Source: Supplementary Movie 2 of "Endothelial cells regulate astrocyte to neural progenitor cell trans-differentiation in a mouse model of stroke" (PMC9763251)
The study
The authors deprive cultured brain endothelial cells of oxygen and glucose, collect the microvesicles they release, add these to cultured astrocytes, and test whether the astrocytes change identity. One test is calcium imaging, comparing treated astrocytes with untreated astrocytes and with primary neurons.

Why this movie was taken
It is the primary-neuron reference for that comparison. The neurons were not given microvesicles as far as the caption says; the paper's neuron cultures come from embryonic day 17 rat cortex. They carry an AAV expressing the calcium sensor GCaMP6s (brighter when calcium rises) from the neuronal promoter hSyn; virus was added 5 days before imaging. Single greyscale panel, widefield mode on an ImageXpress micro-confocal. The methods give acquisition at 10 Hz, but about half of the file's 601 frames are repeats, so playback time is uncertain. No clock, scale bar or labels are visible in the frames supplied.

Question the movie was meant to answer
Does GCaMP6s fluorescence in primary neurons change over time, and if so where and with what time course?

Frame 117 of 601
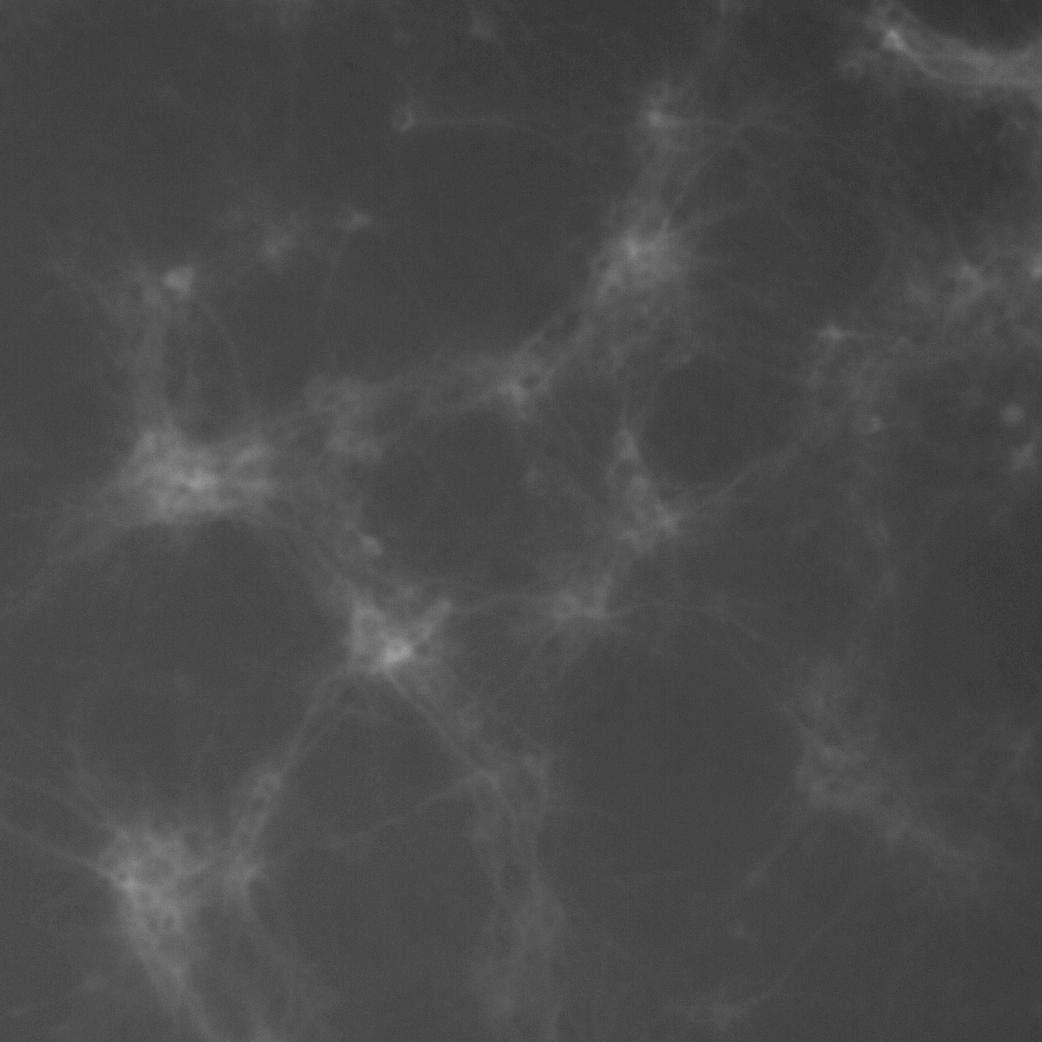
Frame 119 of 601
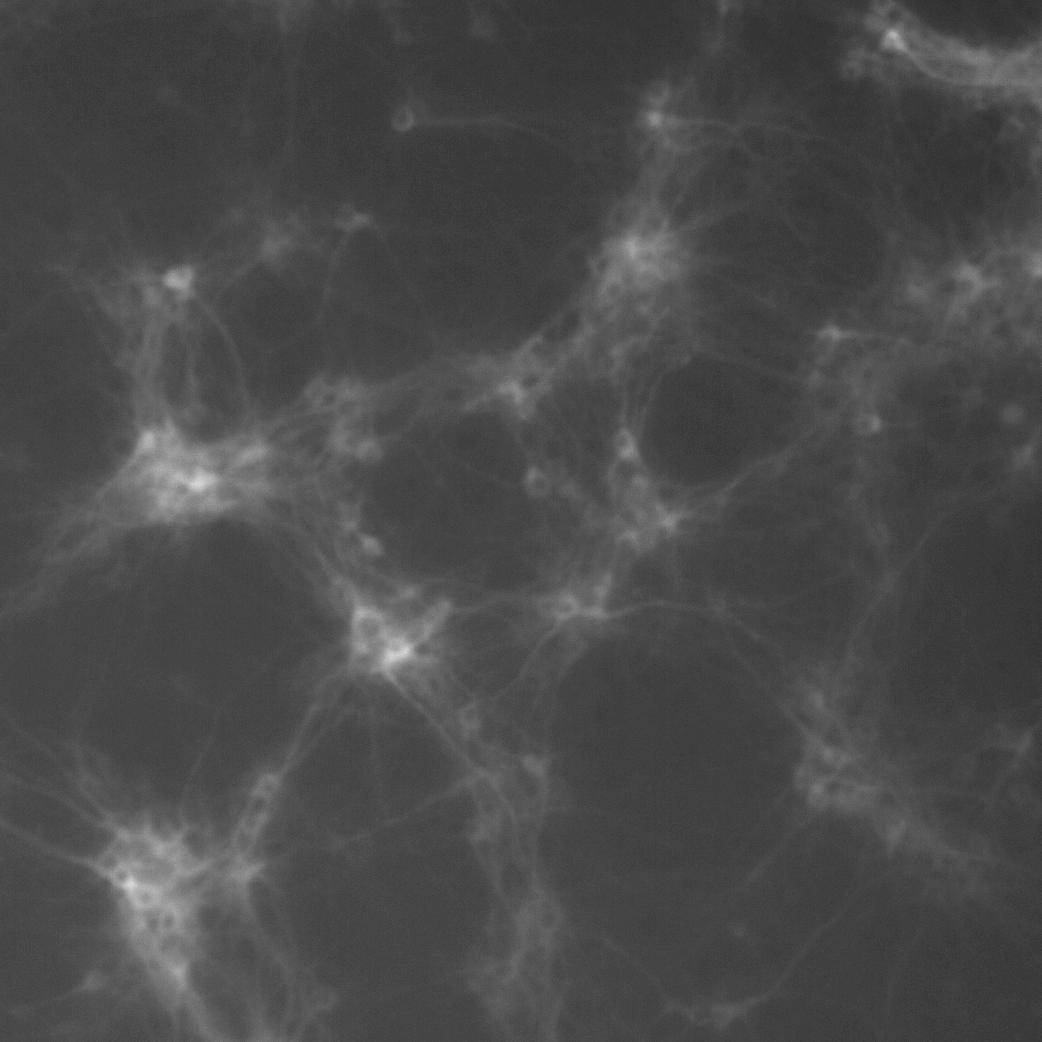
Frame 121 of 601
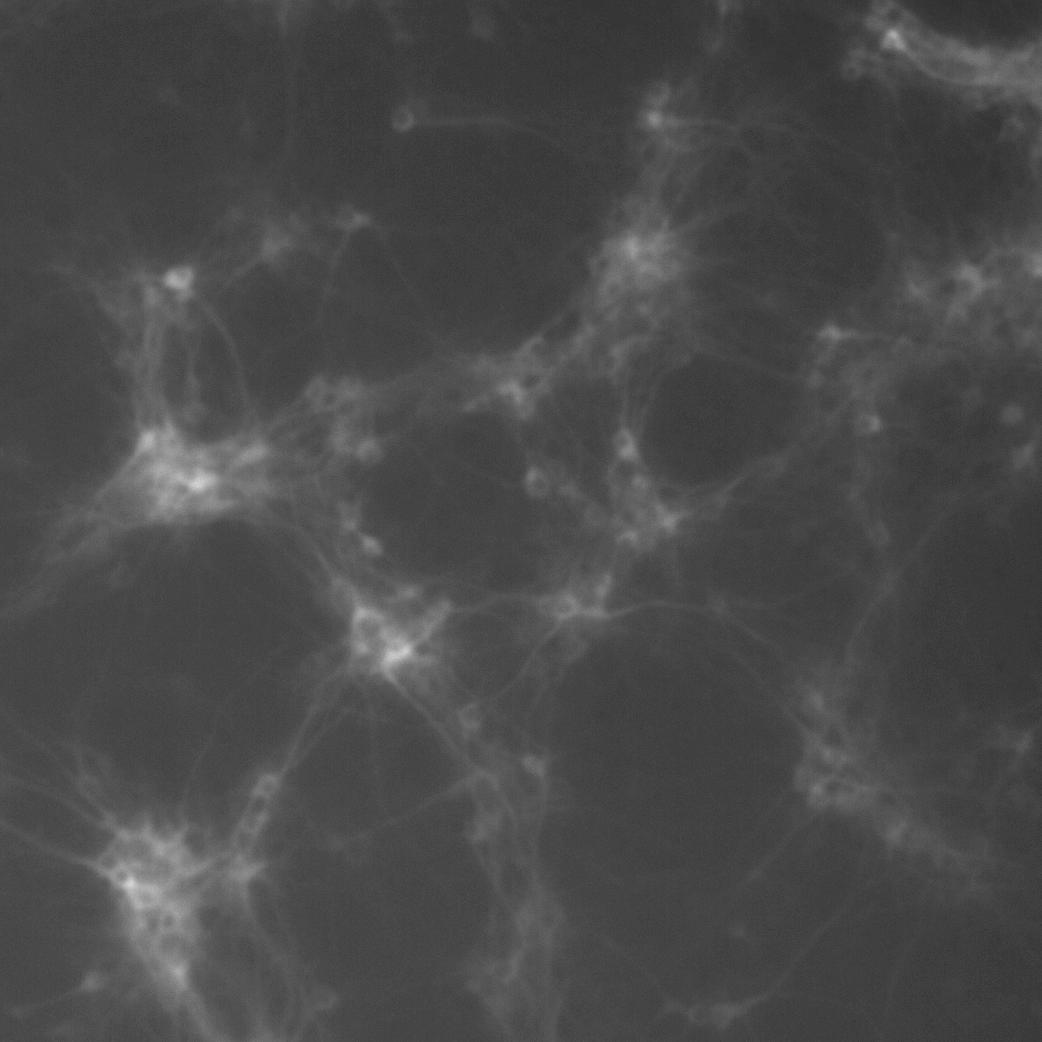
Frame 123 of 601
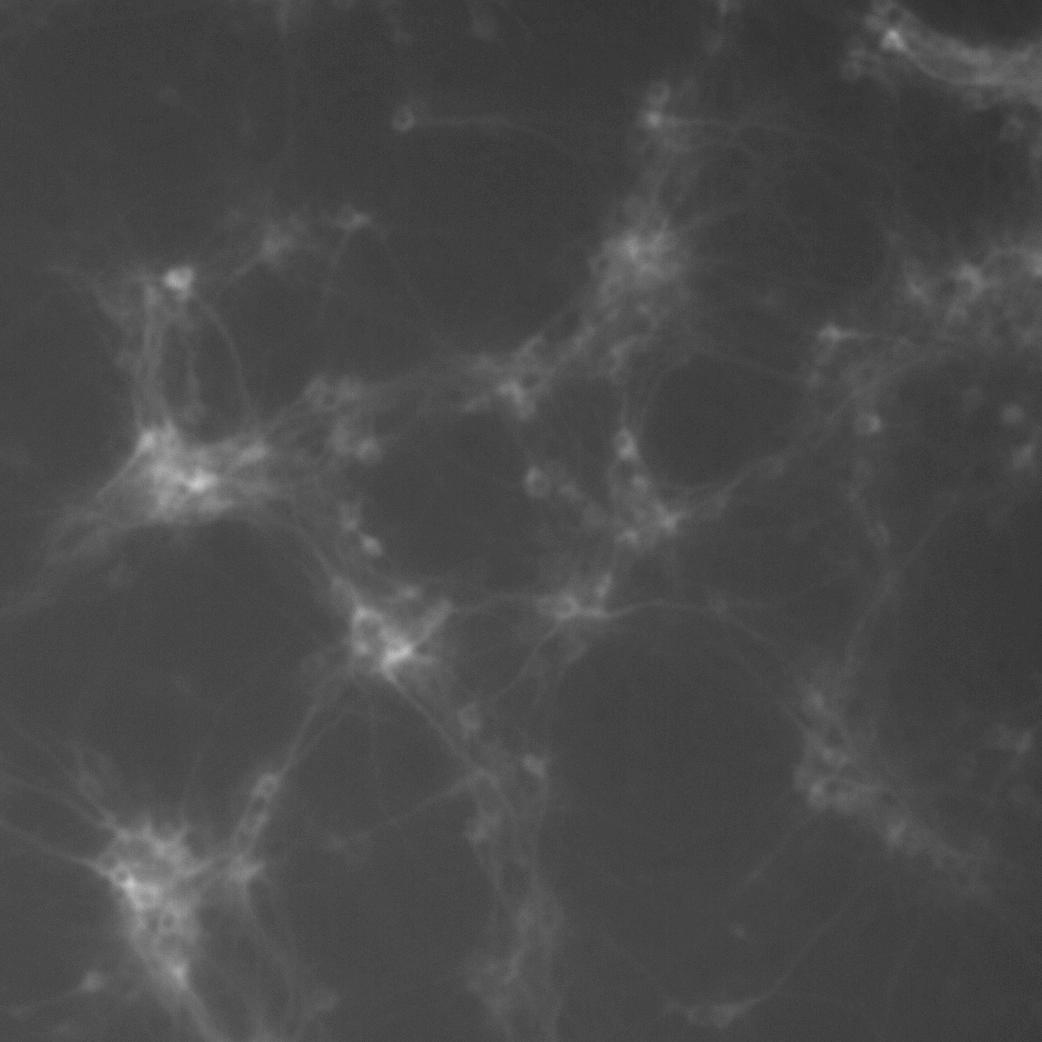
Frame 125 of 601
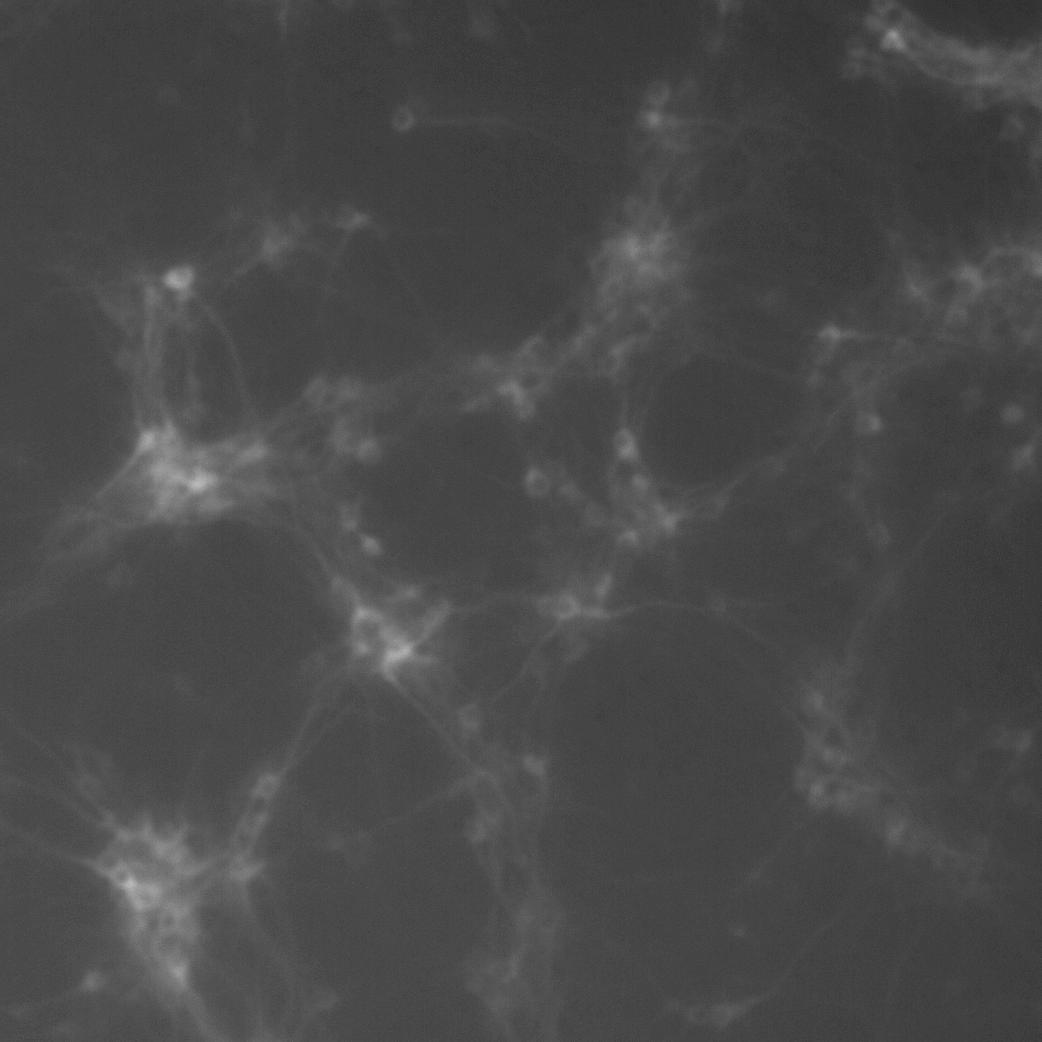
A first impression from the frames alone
Near-complementary ensembles: cells in the gaps that show little or no burst response fire together when the clusters are silent. Seen: the faint body in the gap above the lower-left cluster stays about as faint as at rest in the close-ups of frames 117-127, then lights at 473 with a process running toward the curved soma. The notes report the same for the lower-right bodies and the central-gap soma. Clusters and the isolated upper soma do the reverse. Inference: membership is not just a smaller copy of the burst. These cells may be another class, such as GABAergic neurons, or may be inhibited or shunted during the burst. Full exclusion is not proven, because gaps darken by up to a tenth at the peak and could hide a small rise.

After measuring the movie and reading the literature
Some isolated neurons sat out a network burst
In a dish of rat brain neurons, at least one pair of isolated cells, and probably two more cells, showed little or no signal when the dense clumps fired together, but lit up with other scattered cells 35 seconds later while most clumps stayed dark.

What is missing comes first: there is one burst, no cell-type stain, no drug and no unscaled data, so the cause of any difference between cells is untested.

The first reader saw a burst at frame 117 light the dense clusters and a later event at 473 light cells in the gaps, and proposed near-complementary groups. The images do show largely different cells, but the two events overlap at chance level (0.014), which is independence and not opposition. The two sparse events, near 389 and 473, do share members: mask overlap 0.67 against 0.014 for shifted images.

Of 22 objects active at 473, only 7 have dark enough surroundings to test. Five are below 20% of their later response in the burst, and three are firmly limited: the lower-right pair C/C2 (6%), gap soma F (27%) and faint body H (27%). Two of these three carry doubts. H has a small late rise (16%), and the paper's trace for a site matching F has a burst peak about a third of the later one. Image noise also drops in three of four gaps during the burst, so small rises could be flattened. C/C2 is the solid case: it fires six times outside the burst, before and after, and not in it.

Counts against two clean groups: one lower-right body, B, N and (610,613) respond in both events, and (522,27) rises partly. Most other gap cells lie beside bright fibres and cannot be judged. In reverse, 3 of 65 burst objects rise at 473; of the 12 largest cluster objects, two also fire near 389 and one near 473.

The later event rises across the field within a few tenths of a second, as neurons would. I infer, at about 50%, a sparse set weakly coupled to the cluster network. Chance membership (30%) and refractoriness (10%) remain.

The paper plots part of this. Supplementary Fig. 3k,l is this movie, cropped, without comment on separate groups. The other three movies contain no primary neurons and cannot test it.

Nearest work: rat cultures in which more interneurons mean fewer cells per burst. Independent clusters and recurring sub-populations are also known. What is left is scattered cells that skip a burst and fire together later; nine searches did not find it described, which is a limited search. Many bursts in unscaled data, then GAD67 and VGLUT staining and separate blockers, would decide it.

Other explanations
1. Chance or state-dependent membership (about 30%): for, one burst, and the two sparse events are only 8 s apart; against, 0.67 overlap and six C/C2 events outside the burst.
2. Refractoriness (about 10%): for, C/C2 and F were active about 11 s before the burst, C/C2 strongly (4.0); against, A and J fire fully again after 8.4 s (389 to 473), C/C2 again 2.4 s after 387 (though those events are small), and no earlier peak is detected in H.
3. Masking by normalisation, compression, glow or overlying fibres (about 5% for C/C2, perhaps 25% for F and H, open for the rest): for, noise loss in gaps and the paper's F trace; against, responders are found by the same measures.
4. Inhibition or shunting in the burst: a mechanism within the leading reading, untested; clean cells show no dip beyond the field-wide darkening.
5. Astrocytes or a slow wave (under 5%): against, hSyn promoter, fast onset, decay constants about 7-15 frames; Movie 4 events are broader, 40 frames against 14.
6. Splice, drift or focus (under 2%): fixed spots stay in place.

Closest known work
Nearest, PMC8326976 (opened): rat E16 cortical cultures; more interneurons, fewer cells joining each network burst. Same: incomplete participation. Left as new in the passages read: scattered cells that skip a burst and fire together at another time.
PMC4154651 (opened): clustered cultures where some clusters fire independently or stay silent. Differs: whole clusters, not isolated cells.
PMC4815764 (opened): recurring sub-populations and successive similar burst patterns; supports rival 1. Differs: electrode data, within bursts.
PMC13556013 (opened): Cajal-Retzius cells, 95% of active time inside network events; argues against that identity.
PMC7186407: slices, separates network from non-network calcium events. PMC12790722 and PMC9399774: opened, less close. PMC4294161: seen in search only.
All read by keyword passages, not in full.

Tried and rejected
Soma contrast alone: negative values at A, D and I reflect bright neighbours, not inhibition. Template regression: useful only with dark surroundings. Burst decay fits for gap cells: meaningless without a response. First cross-movie script ran out of memory; the binned rerun finds only 2 active sites in Movie 1, so it says little there. Near-zero correlation as proof of exclusion: rejected. Whole-group exclusion of gap cells: rejected on the counts. Cajal-Retzius identity: not supported.

